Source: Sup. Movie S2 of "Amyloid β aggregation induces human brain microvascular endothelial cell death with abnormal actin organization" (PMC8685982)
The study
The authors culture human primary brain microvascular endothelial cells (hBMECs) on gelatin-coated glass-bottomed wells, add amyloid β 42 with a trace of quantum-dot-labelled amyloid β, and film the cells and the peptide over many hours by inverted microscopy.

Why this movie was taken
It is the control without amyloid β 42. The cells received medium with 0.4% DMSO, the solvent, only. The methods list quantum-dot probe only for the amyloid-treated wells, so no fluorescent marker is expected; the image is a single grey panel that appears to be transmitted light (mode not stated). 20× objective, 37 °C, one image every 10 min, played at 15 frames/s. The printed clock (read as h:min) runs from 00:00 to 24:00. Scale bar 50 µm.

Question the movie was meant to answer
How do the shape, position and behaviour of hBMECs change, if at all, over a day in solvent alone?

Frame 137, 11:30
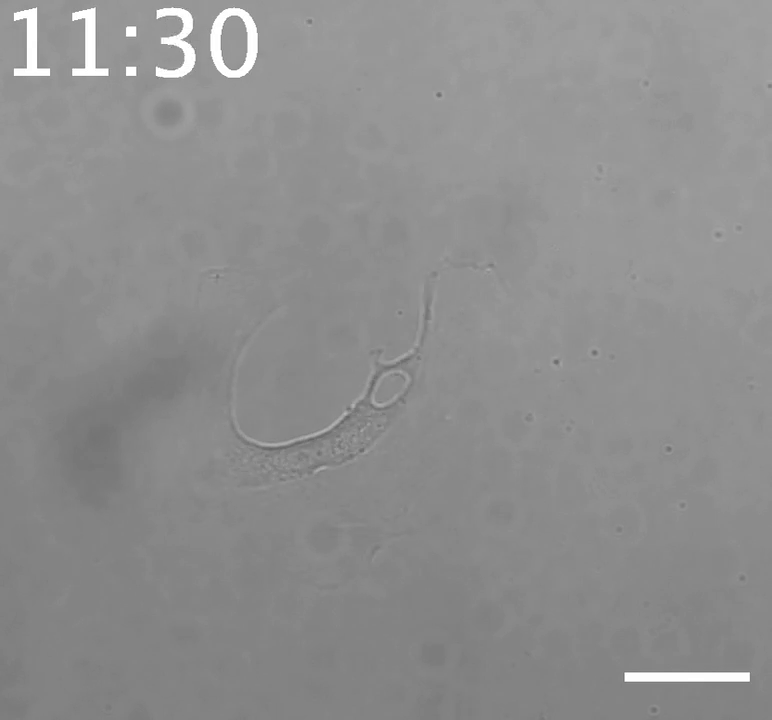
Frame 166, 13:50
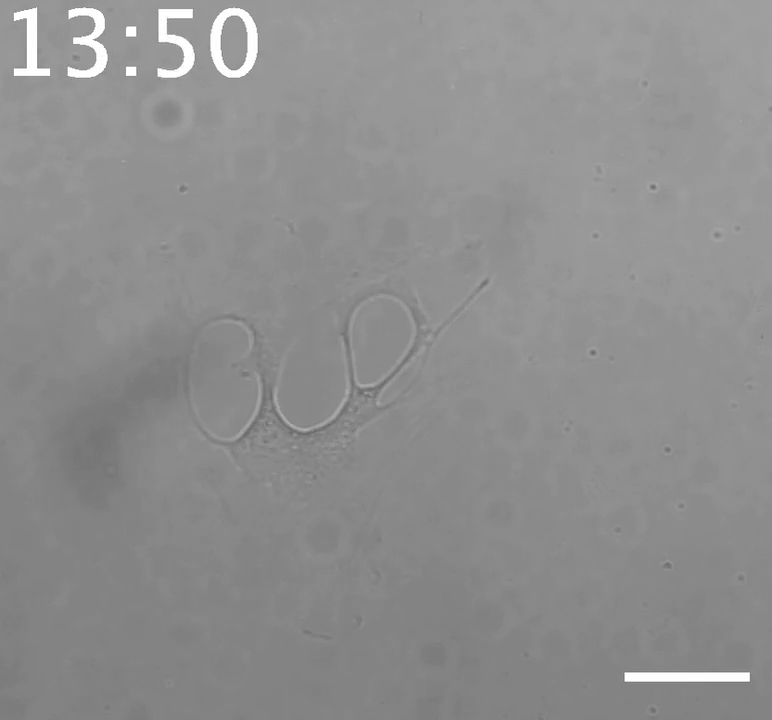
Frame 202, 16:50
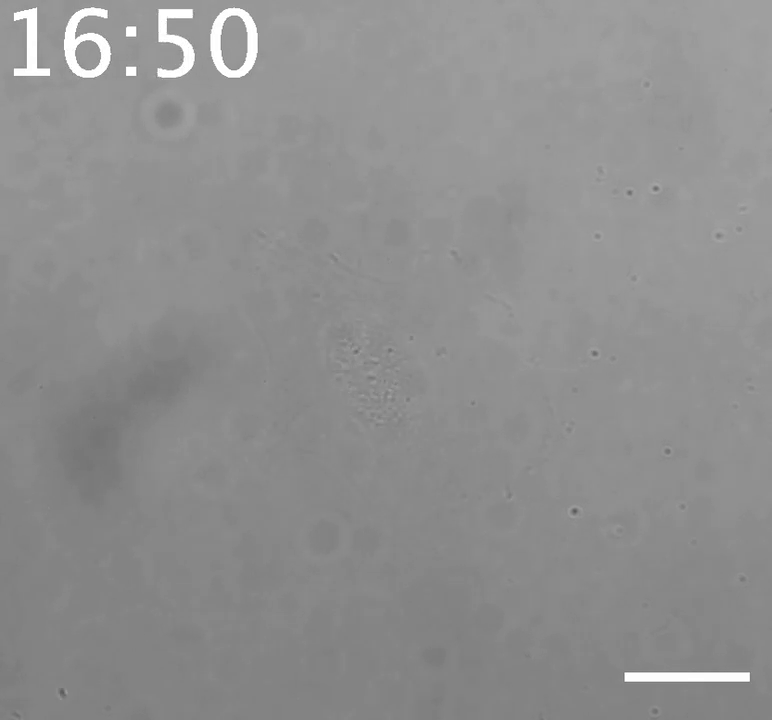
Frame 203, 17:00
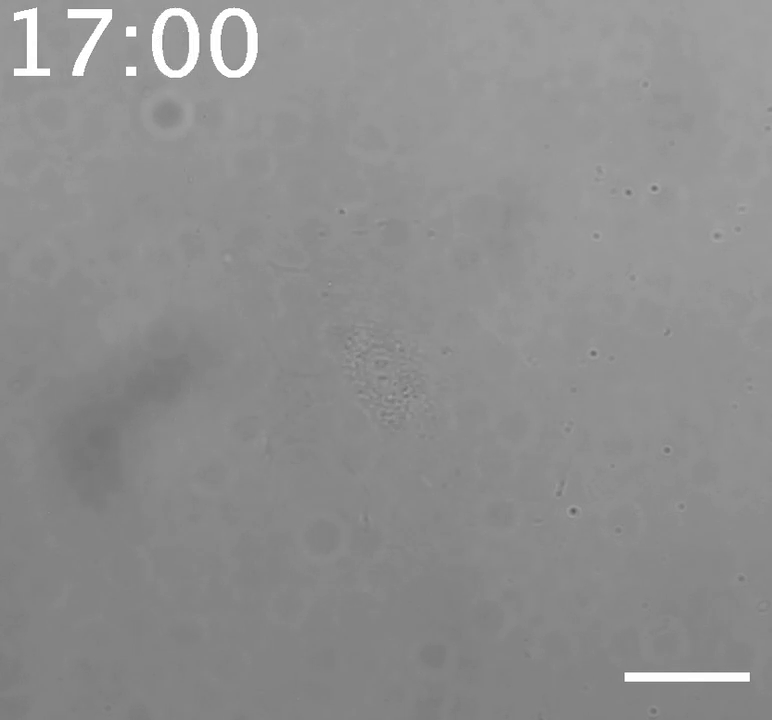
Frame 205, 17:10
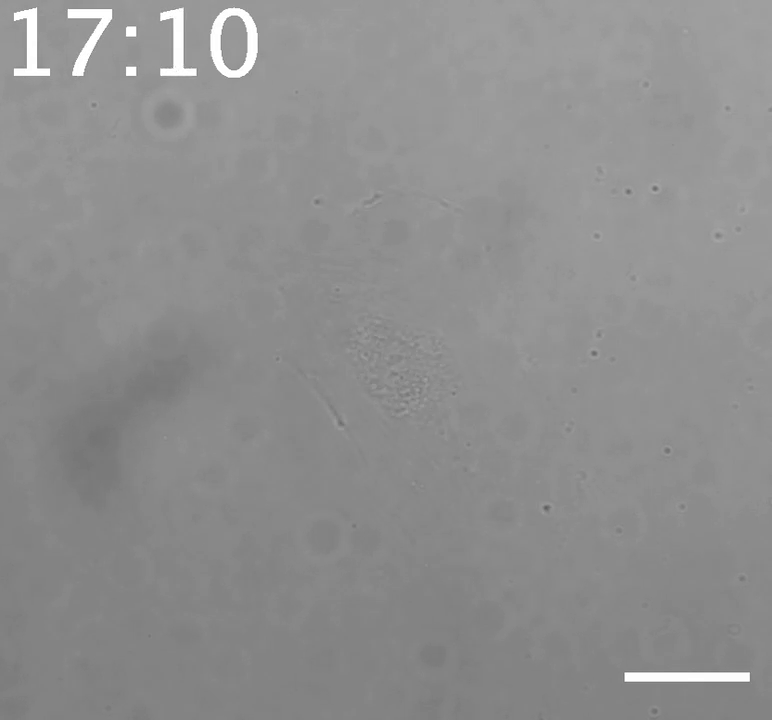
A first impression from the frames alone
The cell encloses an open bay into a complete window, so its own edges may have met and fused or sealed. Seen: a bay still open on its far side at 14:40 has a continuous rim by 14:50–15:00, with a cusp in the wall, and reopens by 15:10. Inference: turning a bay into a hole requires two edges of the same cell to touch and either fuse or form a junction with each other. Known: in brain capillaries a single endothelial cell can wrap around the lumen and seal to itself with tight junctions. The ring could be a flat version of that self-sealing behaviour in a cell without neighbours. Quick reopening would fit a weak self-junction better than full membrane fusion.

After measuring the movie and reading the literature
A crescent-shaped cell briefly closes into a ring
Once, in one brain vessel cell kept in solvent alone, a visible crescent-shaped rim became a complete ring around apparently bare substrate for two images (10-20 minutes) and then opened again; the movie cannot tell whether the cell touched itself or only thickened a film too thin to see.

The test that would decide this claim, a membrane or junction marker with faster imaging, cannot be run on this movie. Contact, fusion and junction are therefore untested, and everything below rests on one event in one cell.

What is seen is sound. A lone, thin endothelial cell in solvent control holds a bay edged by a bright rim. The bay is open at 14:20-14:40, ringed at 14:50 and 15:00, and open on its right at 15:10. The ring appears in two of six independent images; the file repeats frames. Drift is at most 0.6 px. Before closure the visible gap shrinks from about 19 to 8-10 µm.

Whether two edges met is not settled. A grey band lies above the wall at 14:40, and the cell opens round windows in its own lamella at frames 39-66 and 154-166, so a closed rim needs no meeting of edges. The cusp with its spur may be the remains of a broken partition, which would fit a new window merging with the bay. Against this, no bridge signal is found at the expected row in the last 15 px or so at 14:40; the faint line at 14:30 is below the far-field 95th percentile; texture right of the strand is no rougher than the bay. The ray scan also fails at 14:40, giving 6.2 against 4.9 in the ring itself. These results keep true contact open.

Two of the first reader's supports fall. The cusp is 80-90 px from the closing point, so it is not its seam. Fast reopening does not indicate a weak junction, because another window of this cell goes from whole to open in one interval.

A clean closure was seen in none of the four other movies, in sampled frames; a ring-shaped cell was seen in one, from its start. The paper says only that control cells move. Figures 1-4 do not show the event, nor does the supplement's text; its images were not viewed.

The nearest paper opened reports endothelial self-contact and self-fusion in zebrafish vessels; toxin-induced tunnels also have rims and lamellar repair. What would be new is only the flat, unguided setting. I narrowly favour no meeting of edges (55%) over contact (35%), with overlap and other causes taking the rest.

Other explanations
1. Two edges of the cell touched (about 35%), then fused or formed a junction; these cannot be separated. For: ends approach from 19 to 8-10 µm, then no gap; no bridge detected in the last stretch; endothelial self-contact is known in vivo. Against: 1 event, no marker, 10 min interval, and a film below detection is not excluded. Fast reopening does not discriminate: a neighbouring window of this cell is whole at frame 166 (13:50) and open at 168 (14:00).
2. Arms overlapped at different heights without joining (about 5%). One transmitted-light plane cannot exclude it.
3. Two cells, or an artefact (about 5% together). Only one granular body is seen in sampled frames, but the nucleus was not tracked. Drift is at most 0.6 px and the ring is in two distinct images.

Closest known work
PMC4401649 (opened, passages), nearest: zebrafish endothelial cells wrap a lumen, make a self-contact and self-fuse during vessel pruning. Same: an endothelial cell's own edges may meet. Differs: in vivo tube with ZO-1 marker and neighbours; here a flat lone human cell with no marker. It describes Sumida and Yamada 2013 (PMC3839738, could not be opened): MDCK cells forced into a torus around micropillars self-fuse; fibroblasts do not.
PMC5490010 (opened, passages): toxin-induced tunnels in HUVECs, ringed by an actomyosin cable and resealed by lamellipodia-like extensions, maximum radius about 10 µm. Same: rimmed holes through one cell. Differs: here no toxin and a bay about 50 µm across.
PMC10959525 (search abstract only): caveolin-1 limits tunnel expansion.
Left as new: only the flat, unguided setting in one human brain endothelial cell, and only if contact occurred.

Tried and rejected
Cusp as a fusion seam: rejected, 80-90 px from the closing point. Fast reopening as evidence for a weak junction: rejected, another window of the cell opens in one interval. Faint sheet as proof of continuity before closure: withdrawn, no signal at the bridge row in the last 15 px or so. Ray scan as an open/closed test at 14:40: fails (6.2 there against 4.9 in the ring). Texture rms as a lamella map: only suggestive; far boxes read 1.43 (debris), 0.42 and 0.24, and boxes right of the strand 0.27 and 0.26. Title searches did not return the MDCK papers; the micro-wound search gave no closer match.

